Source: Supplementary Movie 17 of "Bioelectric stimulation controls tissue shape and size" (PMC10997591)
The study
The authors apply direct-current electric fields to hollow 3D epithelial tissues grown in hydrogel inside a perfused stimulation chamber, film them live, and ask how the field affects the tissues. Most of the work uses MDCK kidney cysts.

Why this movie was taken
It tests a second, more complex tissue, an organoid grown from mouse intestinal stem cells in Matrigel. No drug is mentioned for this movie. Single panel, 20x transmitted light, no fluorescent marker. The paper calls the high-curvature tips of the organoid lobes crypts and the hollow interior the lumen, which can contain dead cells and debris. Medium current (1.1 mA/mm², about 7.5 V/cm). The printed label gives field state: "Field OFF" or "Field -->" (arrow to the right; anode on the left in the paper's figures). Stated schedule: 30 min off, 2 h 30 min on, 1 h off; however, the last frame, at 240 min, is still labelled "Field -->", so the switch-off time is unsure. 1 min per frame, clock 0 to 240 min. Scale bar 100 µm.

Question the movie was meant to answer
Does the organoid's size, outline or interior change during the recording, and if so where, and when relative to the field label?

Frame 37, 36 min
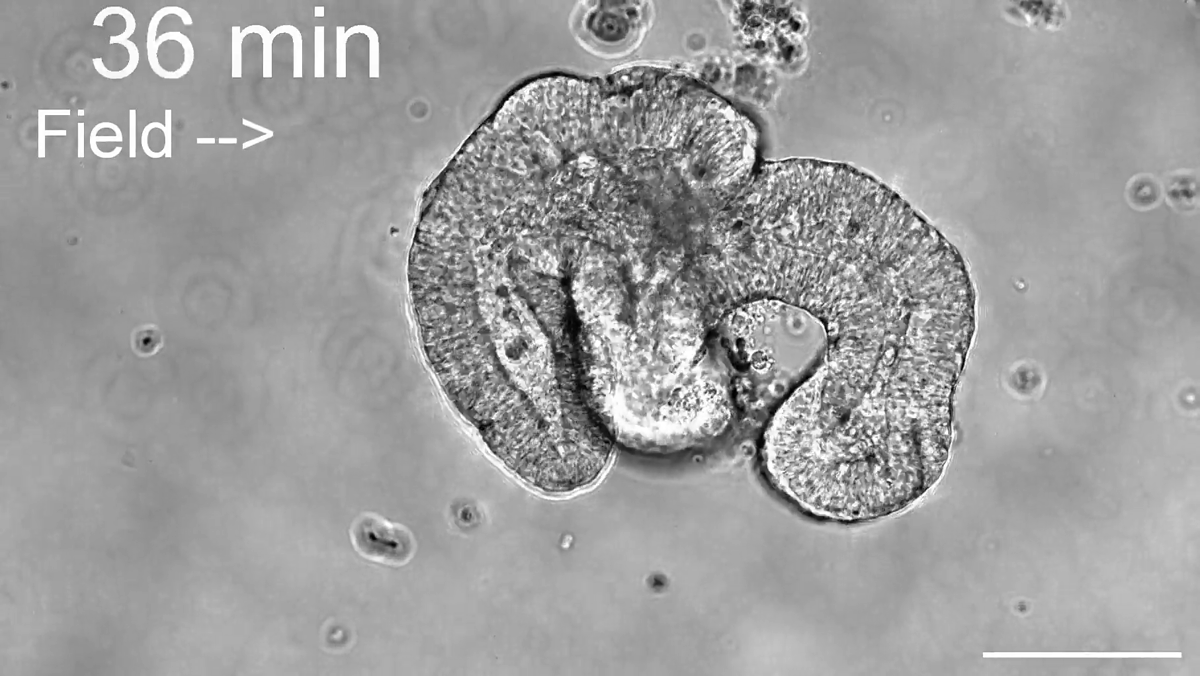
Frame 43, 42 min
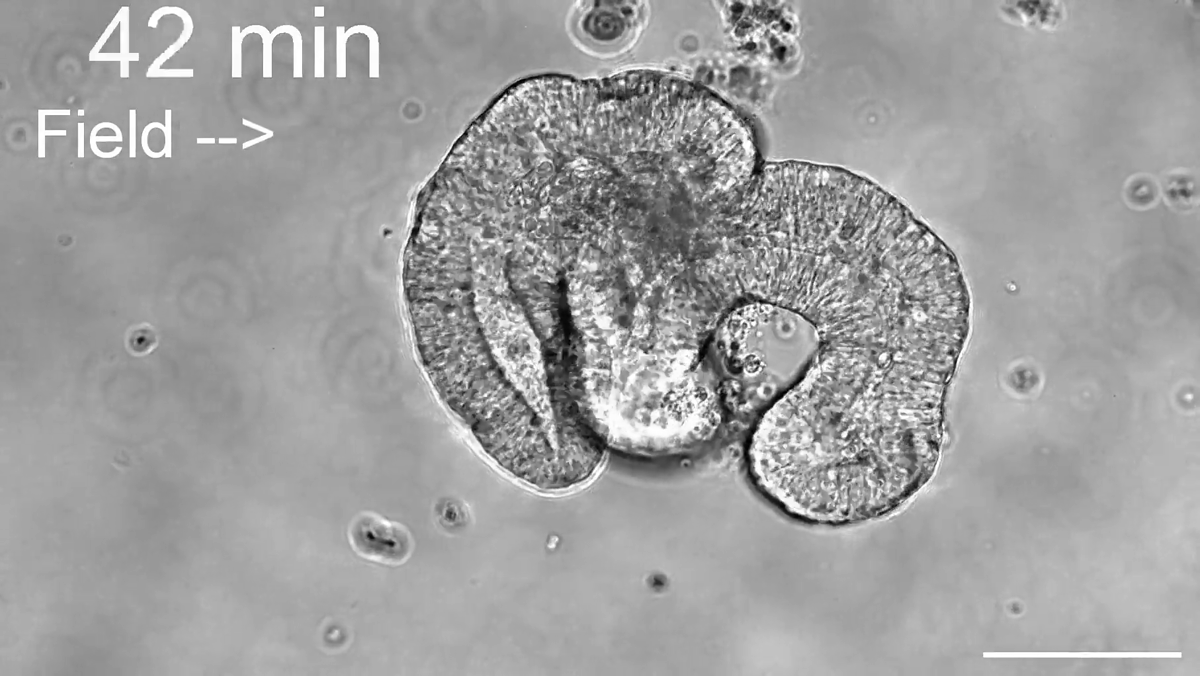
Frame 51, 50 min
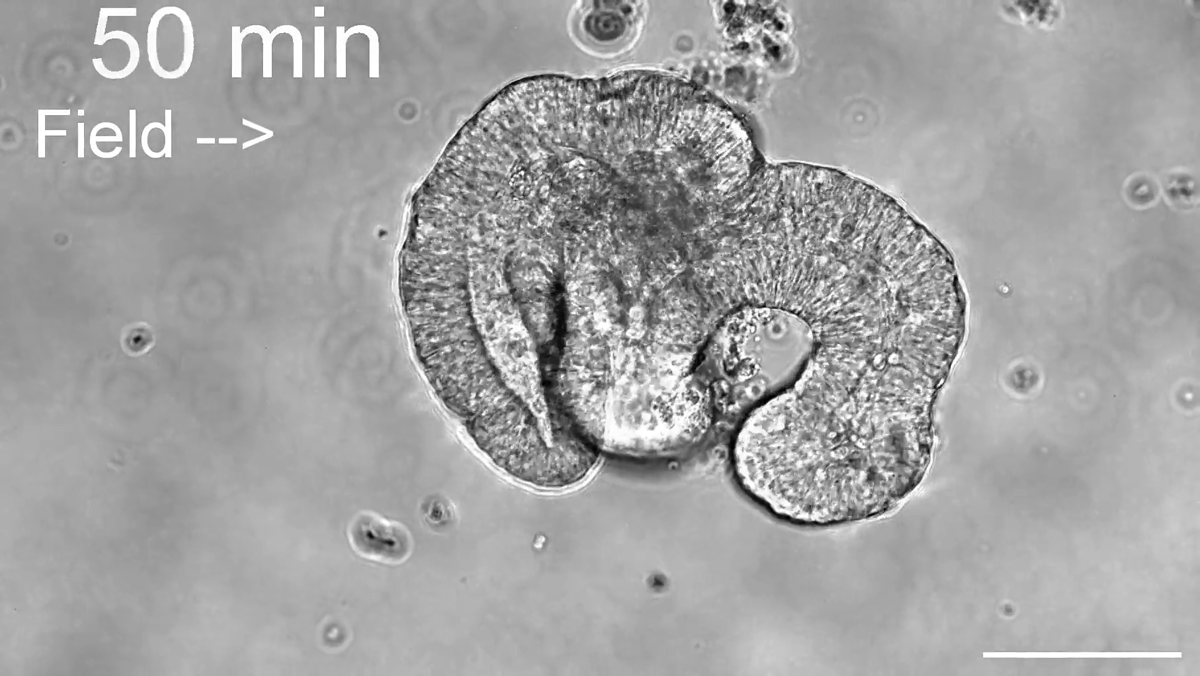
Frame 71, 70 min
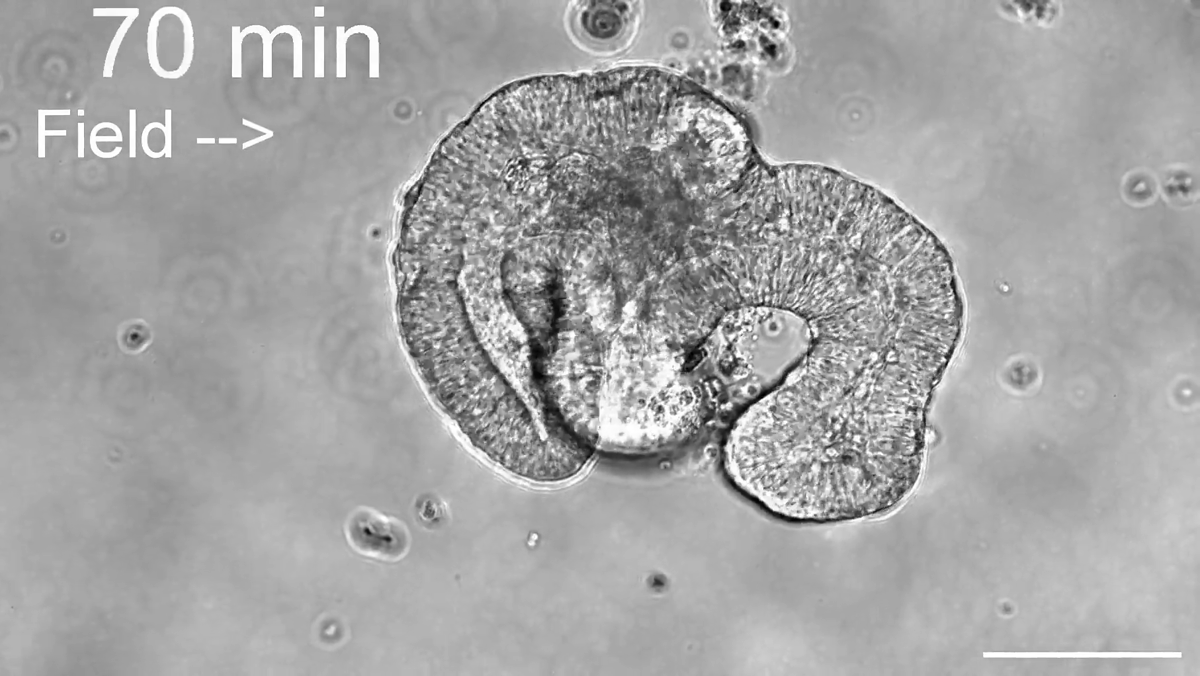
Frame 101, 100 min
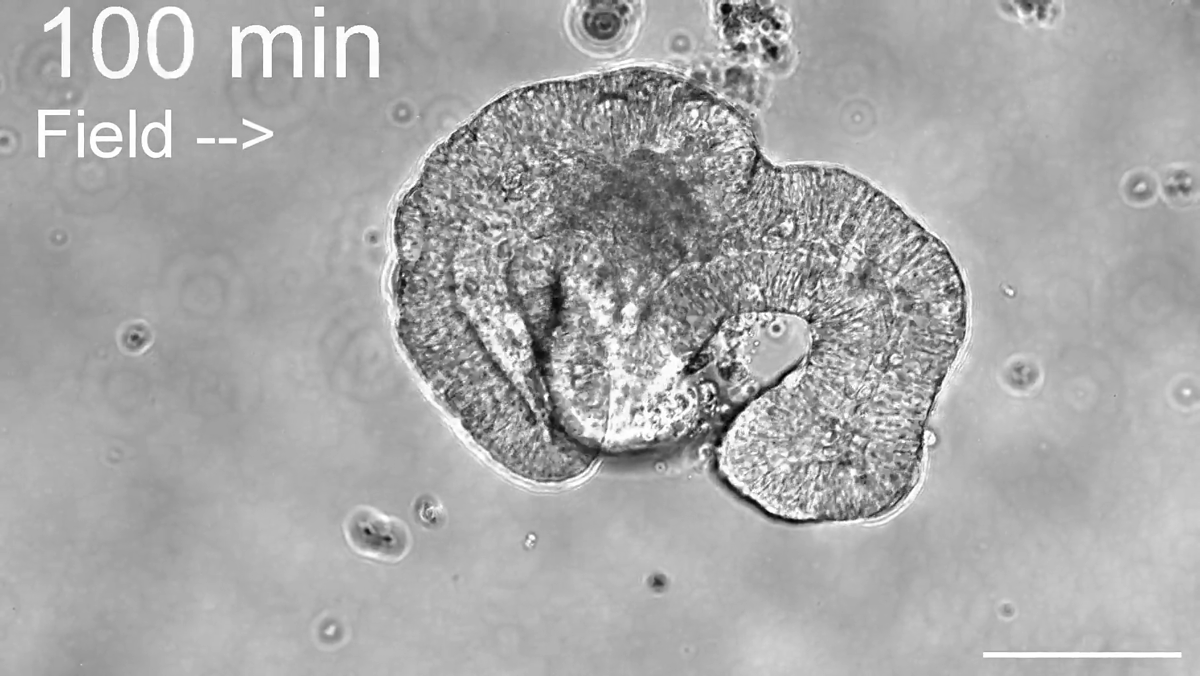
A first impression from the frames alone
One crypt opens a cavity soon after the field starts and loses it within about two minutes of the scheduled stop. Frames: a spindle-shaped cavity shows by 34-36 min in the anode-facing crypt, is broadest at about 162-180 min, gives way to speckled columnar tissue by 182 min and does not reopen by 240 min. The anode-distant crypt shows only a slit. The outline barely shrinks at closure. Known: luminal ion gain draws water across a sealed epithelium. Inference: current loads or holds ions in one crypt, and closure without shrinkage needs cell thickening, fluid moving to another part of the lumen, or flattening in depth. Gel particles change focus near both transitions, so the two-minute speed may be partly optical.

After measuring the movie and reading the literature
Gut organoid cavity closes minutes around field-off
In one of two filmed mouse gut organoids, the lobe nearest the positive electrode opened a visible cavity within about five minutes of switching on an electric field and lost it within about three minutes of the scheduled switch-off, but a focus change or a leak at that moment cannot be ruled out and the second organoid's cavity collapsed earlier, with the field still due to be on.

The decisive tests, a z-stack and a logged current, do not exist for this movie, and the only repeat went against closure at switch-off. What follows rests on one organoid.

An intestinal organoid lobe is a thick-walled tube with a narrow channel. When the field came on at 30 min, the channel in the left, anode-facing lobe parted into a debris-filled spindle by 34-36 min. The walls first moved inward; the lobe spread later. The cavity lasted through the field period, blurring at 137-155 min and sharpening again. It was intact at 180 min, half filled at 181, nearly gone at 182, gone by 183-185 and absent to 240.

The label says the field stayed on. Every tissue region measured changes at 180->181 min, the scheduled stop, though single regions show larger peaks at other times. Movie 16 shows a weaker rise at the same minute. I infer, at about 85%, that the current stopped and the label is wrong.

Real emptying or focus? Probably some of each. Gel particles and the other crypt change appearance at the same moment. A particle beside the lobe recoiled about 3 um more than far ones, but it may also have moved in depth. I put current-dependent emptying at about 55%.

Several measurements speak against a simple inflate-deflate story. The outline grew no faster with the field than before or after it, and was larger at 240 min than at 180. Movie 16's left lobe opened too, making 2 of 2, but collapsed from about 160 min with the field still due to be on, beside a degraded wall. So closure at the stop is 1 of 2.

The first reader's puzzle, closure without shrinkage, is mostly geometry: a thick wall filling a narrow tube barely moves its outer surface. Conserved wall tissue predicts 18% area loss in Movie 16 against 17% measured, and about 950 px here against about 500 px. Cell swelling is not needed.

The paper reports the left-crypt inflation in its caption and shows CFTR dependence in Fig. 6. It shows MDCK cysts deflating mostly over hours; the one cyst I opened stayed open 170 min after field-off. I found nothing on organoids after switch-off. The nearest other paper opened drains organoids by laser. What is new is one lobe closing within minutes around switch-off. Its cause, the fluid's route and any polarity rule are untested.

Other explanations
1. Focus or depth shift at 180 min hides a cavity that persists (about 25% as main cause; probably adds to the apparent speed). For: gel particles and right crypt change appearance at 181-183 min; focus altered cavity clarity at 137-162 min; the outline loss is half the tube prediction; outline continues to grow afterwards. Against: filling over successive frames, far particle NCC 0.98, no return by 240 min.
2. Spontaneous leak or rupture coinciding with 180 min (about 15%). For: Movie 16 collapses from about 160 min, field scheduled on, beside a degraded wall; the source paper reports bursting in MDCK cysts. Against: onset within a minute of the scheduled stop, with simultaneous change in every tissue region measured.
3. Cell swelling fills the lumen (under 5%). Not needed, but not measured.
4. Polarity- or lobe-specific loading. Anode-facing lobe in 2 of 2 organoids, but polarity was never reversed and the lobes differ anatomically: cannot tell.
5. Repeated frames: no zero-difference frames.

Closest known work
PMC10997591 (source, opened): field-driven filling of organoid lobes; MDCK cysts deflating after field removal, gradually on average with a subset dropping suddenly. Left as new: one organoid lobe closing within minutes around switch-off.
PMC11999871 (opened): mouse intestinal organoids swollen with PGE and drained by laser breakage; lumen volume, thickness and crypt shape are coupled. Same: emptying changes shape. Differs: no electric field or switch-off.
PMC5101536 (not opened; abstract): PGE2-driven organoid swelling.
PMC12238380 (not opened; abstract): lumen dynamics with and without pressure.
Searches found no paper on minute-scale closure at the end of a DC field.

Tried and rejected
Stage drift alone: far particles moved only about 3 px. Repeated frames: none. Movie 16 as a second closure at switch-off: rejected, it collapsed earlier. Cell swelling as a requirement: conserved-wall geometry fits Movie 16 and over-predicts Movie 17 about twofold. Outline area as a sign of field-driven inflation here: rejected, growth is no faster with the field than before or after. Label as evidence of field-on to 240 min: judged unlikely, not disproved. Debris contrast as a focus meter: uninformative. First area script returned nothing, rerun as a check. No volume estimate is possible from one plane.

